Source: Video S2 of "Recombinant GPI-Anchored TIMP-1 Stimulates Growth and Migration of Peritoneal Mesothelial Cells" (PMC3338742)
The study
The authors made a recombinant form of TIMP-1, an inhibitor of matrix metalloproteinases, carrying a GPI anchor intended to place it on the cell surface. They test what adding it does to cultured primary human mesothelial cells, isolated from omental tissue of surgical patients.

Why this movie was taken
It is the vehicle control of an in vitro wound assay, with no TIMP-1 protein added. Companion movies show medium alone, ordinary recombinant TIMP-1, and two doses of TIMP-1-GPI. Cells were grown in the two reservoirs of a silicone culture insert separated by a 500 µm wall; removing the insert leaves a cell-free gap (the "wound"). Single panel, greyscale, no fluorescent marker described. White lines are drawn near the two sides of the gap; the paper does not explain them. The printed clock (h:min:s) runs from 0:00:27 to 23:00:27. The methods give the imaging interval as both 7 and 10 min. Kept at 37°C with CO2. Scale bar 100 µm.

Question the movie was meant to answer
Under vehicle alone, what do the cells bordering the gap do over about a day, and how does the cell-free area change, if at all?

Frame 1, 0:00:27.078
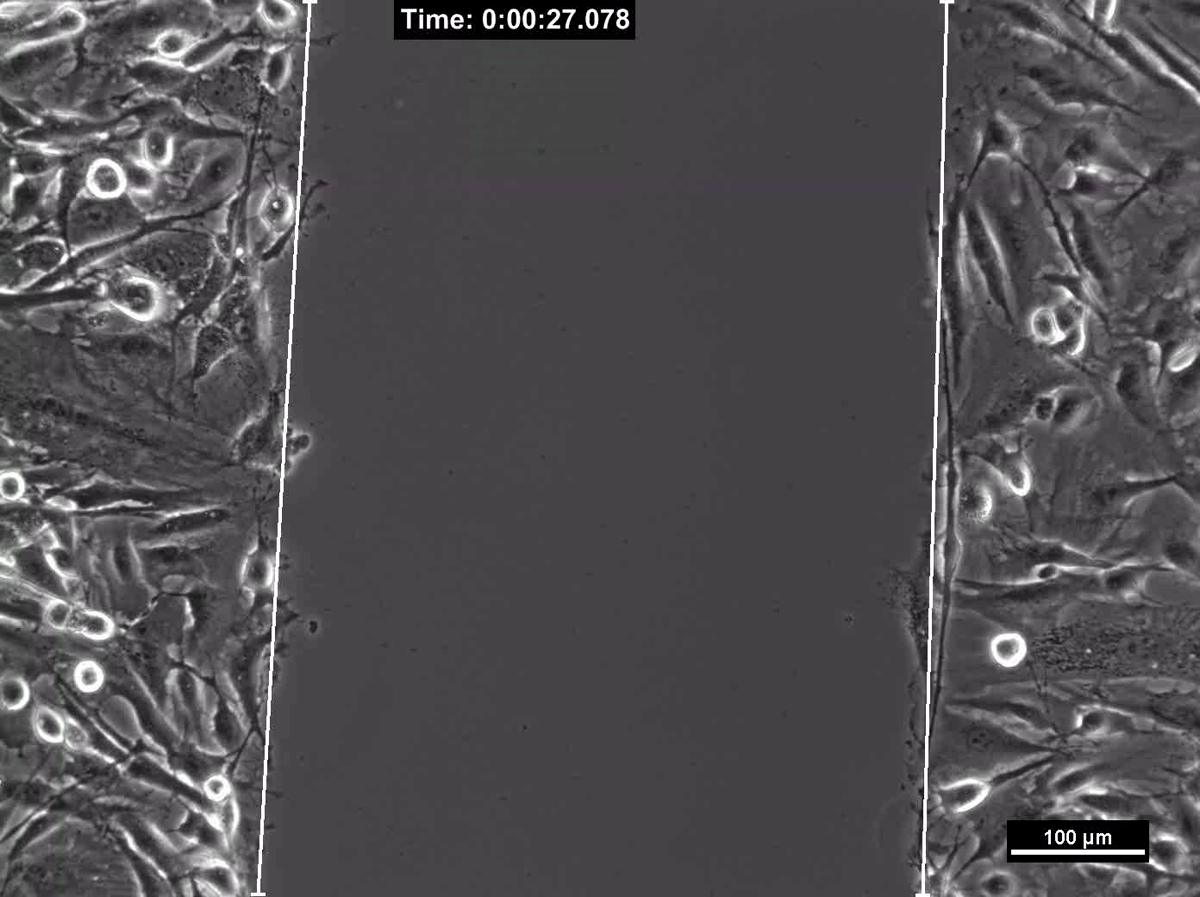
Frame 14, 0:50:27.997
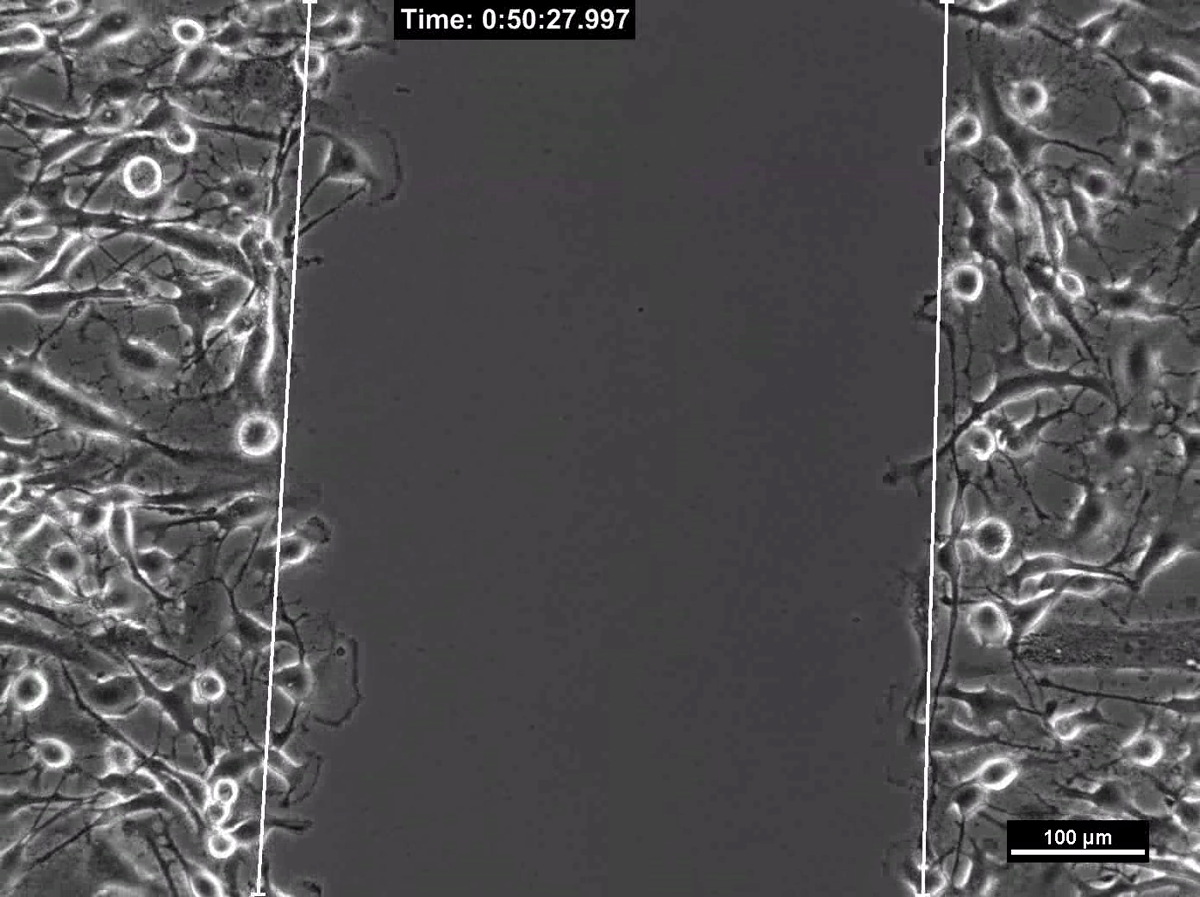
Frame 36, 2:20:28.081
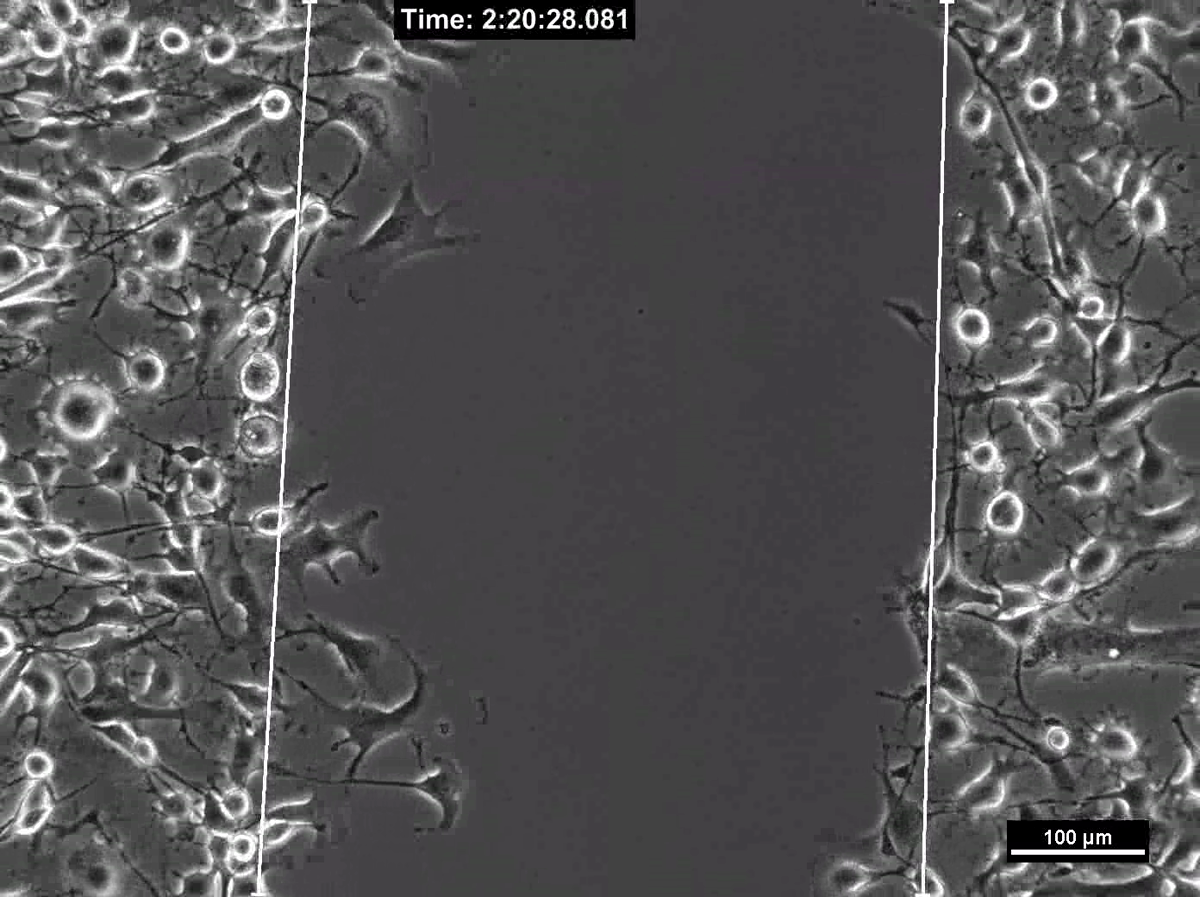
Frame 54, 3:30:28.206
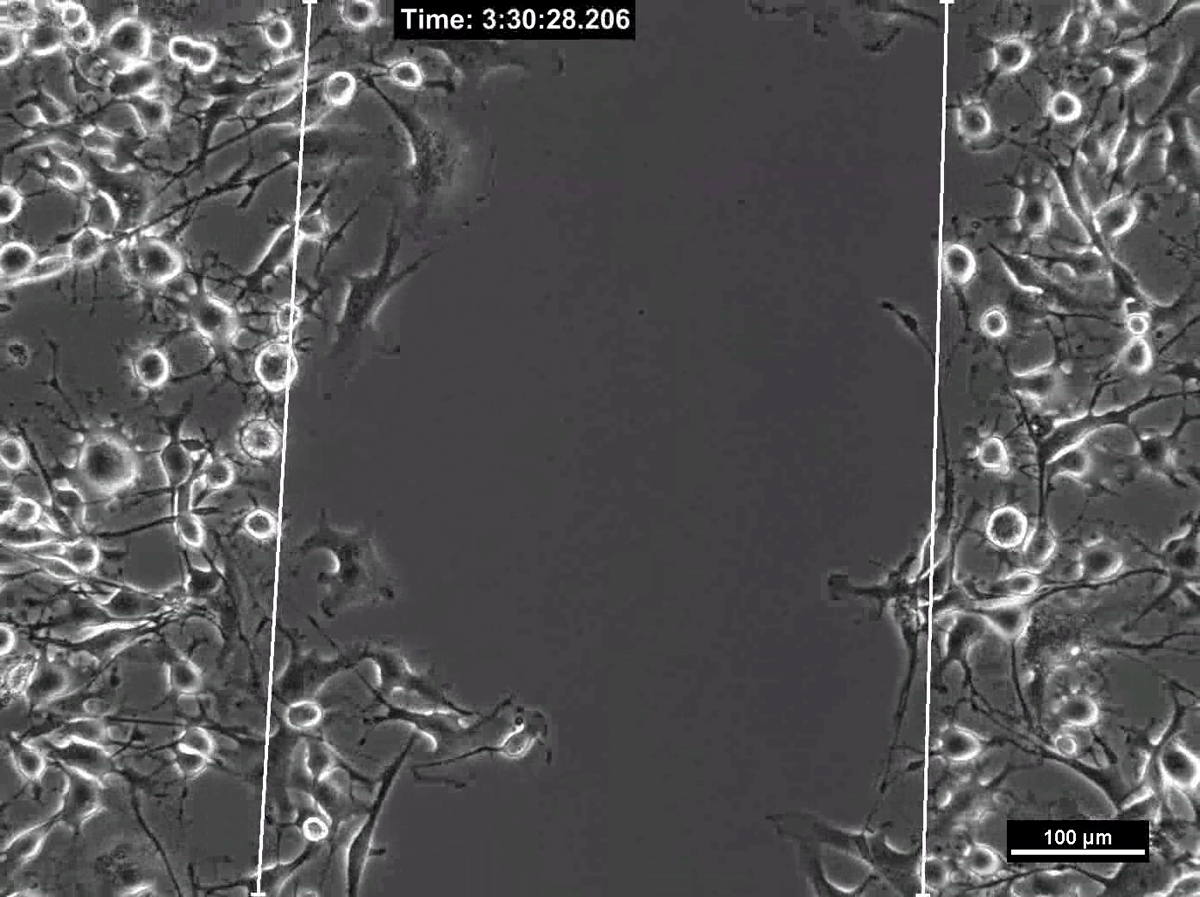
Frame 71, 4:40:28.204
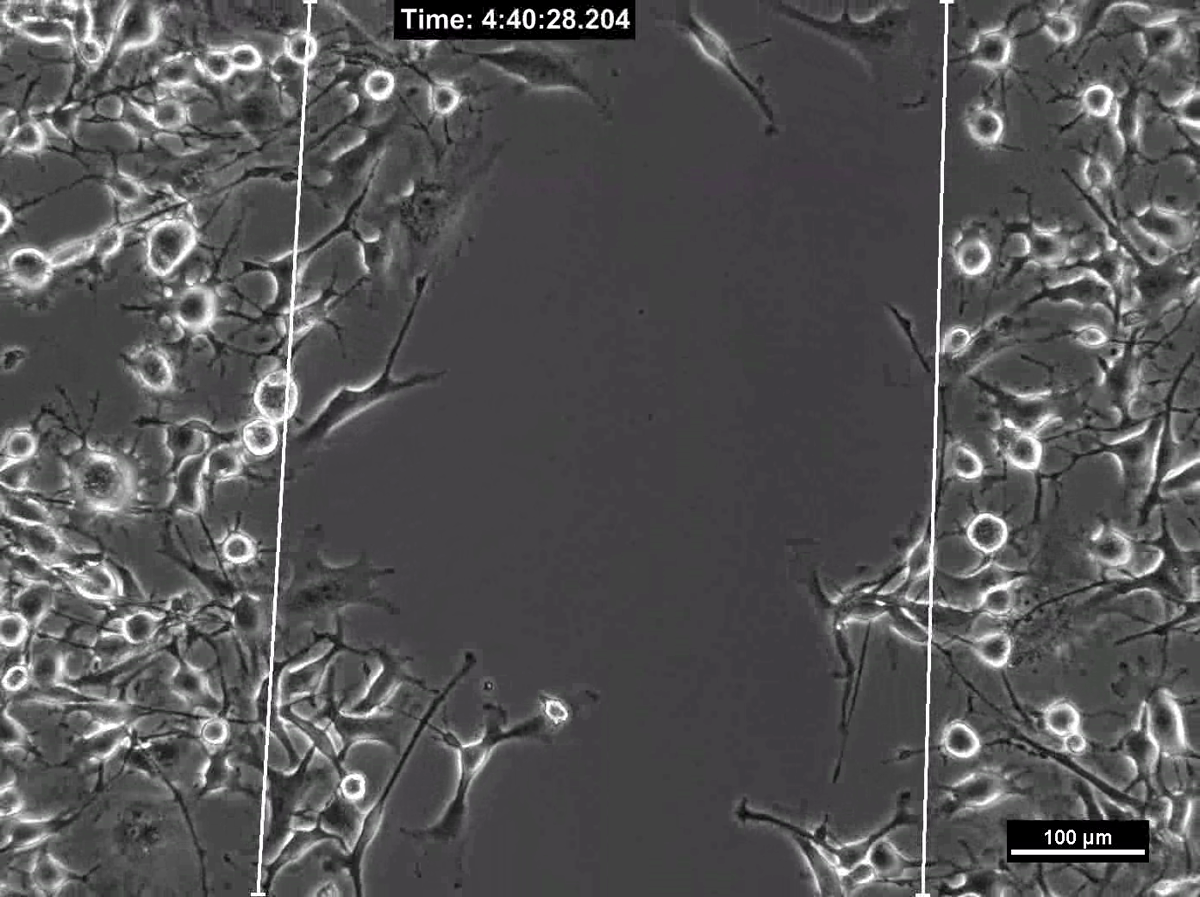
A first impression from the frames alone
Edge cells spread while cells behind them collapse. Seen: between about 0:30 and 3:50, edge cells put out broad lamellipodia into bare substrate. In the same hours many cells behind them narrow, round up and expose bare patches. Inference: a purely global insult (medium, light, temperature) should hit both groups, so position or local crowding may set the response. Possible causes are prior tension in the dense layer, fewer substrate adhesions per cell there, or matrix that differs under the old layer and the old wall. Advance would then start from a layer that is losing adhesion.

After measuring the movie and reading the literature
Control cell sheets round up, border included
In all three control wells cells round up within the first hours both deep in the sheet and beside the gap, while some border cells crawl forward; the counts do not show that the edge is protected, nor can they exclude a modest effect.

The test that would settle this, following every border and interior cell with its spread area, was not done; the evidence is counts of round cells in strips, plus eye inspection.

Under vehicle two things happen together. At least four cells on the left border put wide lamellipodia onto bare substrate within two hours. Behind them cells narrow, brighten and often become spheres held by thin fibres. The reader saw both correctly.

The contrast by position is not established. Between 0:00 and 3:50, round cells increase in the strip within 40 um of the border at 6 of 6 control borders, and deeper in the sheet at 6 of 6. Pooled, the edge goes from 12 to 34 and the interior from 49 to 128; the ratio of fold rises is 1.08 (0.52-2.26), and 0.89 and 0.94 at 0:50 and 1:50. Spheres with open space in front occur in vehicle, medium and rTIMP-1. But the interior rise is the larger at 4 of 6 borders, counts are small, and a twofold effect is not excluded. So the reader's refutation condition is approached, not met. Border cells that spread also leave the strip, which the counts cannot correct. I give edge protection about one in four.

The premise that a shared insult would hit both groups fits what is seen: both round. The companions show that wells differ. Rounding rises in 3 of 3 control wells (pooled edge plus interior, 61 to 162) and not in 2 of 2 TIMP-1-GPI wells (17 to 8). Clock offsets in fixed order suggest one run on one stage (inference), so a stage-wide insult alone does not account for this. The protein, handling and starting state remain open; the 7 ng/ml well was flatter from the start, and there is one well per condition.

New gap cover by 3:50, worked out from flat area and strip area, is about 4.6, 3.7 and 4.3 x10^4 um2 in controls and 3.9 and 4.7 with TIMP-1-GPI. This measure may undercount thin cells in the GPI wells. Texture cover at 23 h is 57-71% against 93-95%, in line with the paper's plot, where control wound area falls and climbs back. The text describes neither this rebound nor the early rounding.

Verdict: real spreading, real rounding, edge protection not shown. Both processes are ordinary. What is left is a lead about well-level rounding, needing replicate wells of matched density and a no-gap control.

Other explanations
1. Edge position or free space reduces rounding (the reader's view), about 25%. For: at least 4 left-border cells of S2 spread while neighbours contract; interior fold larger at 4 of 6 control borders. Against: pooled ratio near 1, edge strip rises at 6 of 6 borders, border spheres with bare substrate in front.
2. Crowding alone sets rounding, about 12%. For: the most crowded areas (S2, outer left of S3) have most round cells at the start. Against: the sparser medium well goes from 7 round cells to 30 by 3:50 while the 14 ng/ml GPI well goes from 15 to 6. Cell number per strip was not measured.
3. Focus, illumination or display change, under 3%. Against: stable background and visible shape change with retraction fibres.
Trigger, a separate and untested question: (a) insert removal and serum-free wash, countered by TIMP-1-GPI; (b) different handling or starting state of GPI wells, the 7 ng/ml well being flatter at time zero; (c) protease-driven loss of adhesion. One well per condition cannot separate these.

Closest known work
Opened: only PMC3338742, the source. Same movies; it reports endpoint closure and plots wound area, and does not mention early rounding or compare edge with interior. What is left as new against it: the early rounding in 3 of 3 control wells and its absence in 2 of 2 GPI wells.
Not opened, opening lines seen in search only: PMC3167843, microfluidic wound assay, sheet retraction and tension without cell damage, isolates free space; epithelial, no TIMP-1. PMC13404738, mouse epicardial gap closure with tissue-wide extension-contraction; cohesive closure driven by growth pressure. PMC2367025, thromboxane mimic causes endothelial rounding and border retraction; no free-edge comparison. PMC6359047, designer TIMP-1 on a GPI anchor in renal carcinoma; different question. How far these overlap is untested.

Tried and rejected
First ring detector gave no output; rewritten at half resolution, run at three settings. Local-texture cover cannot show bare patches in dense layers because halos and fibres fill them. The flatness measure reads thin flat cells as bare and was not used for the edge/interior verdict; between borders it is inconsistent (S2 right border, 6-40 um: 9.8% at 0:00, 6.0% at 3:50). Image difference under-counted distinct frames in the two GPI movies (126 and 136), probably from low contrast. A statement in my first draft that a twofold position effect was just excluded was wrong and is withdrawn. Not run: single-cell tracking, cell number per strip, front tracking. Not possible here: replicate wells, no-gap wells, adhesion stains. Ten literature searches found no report of this rounding; title and abstract searches are weak evidence of absence.

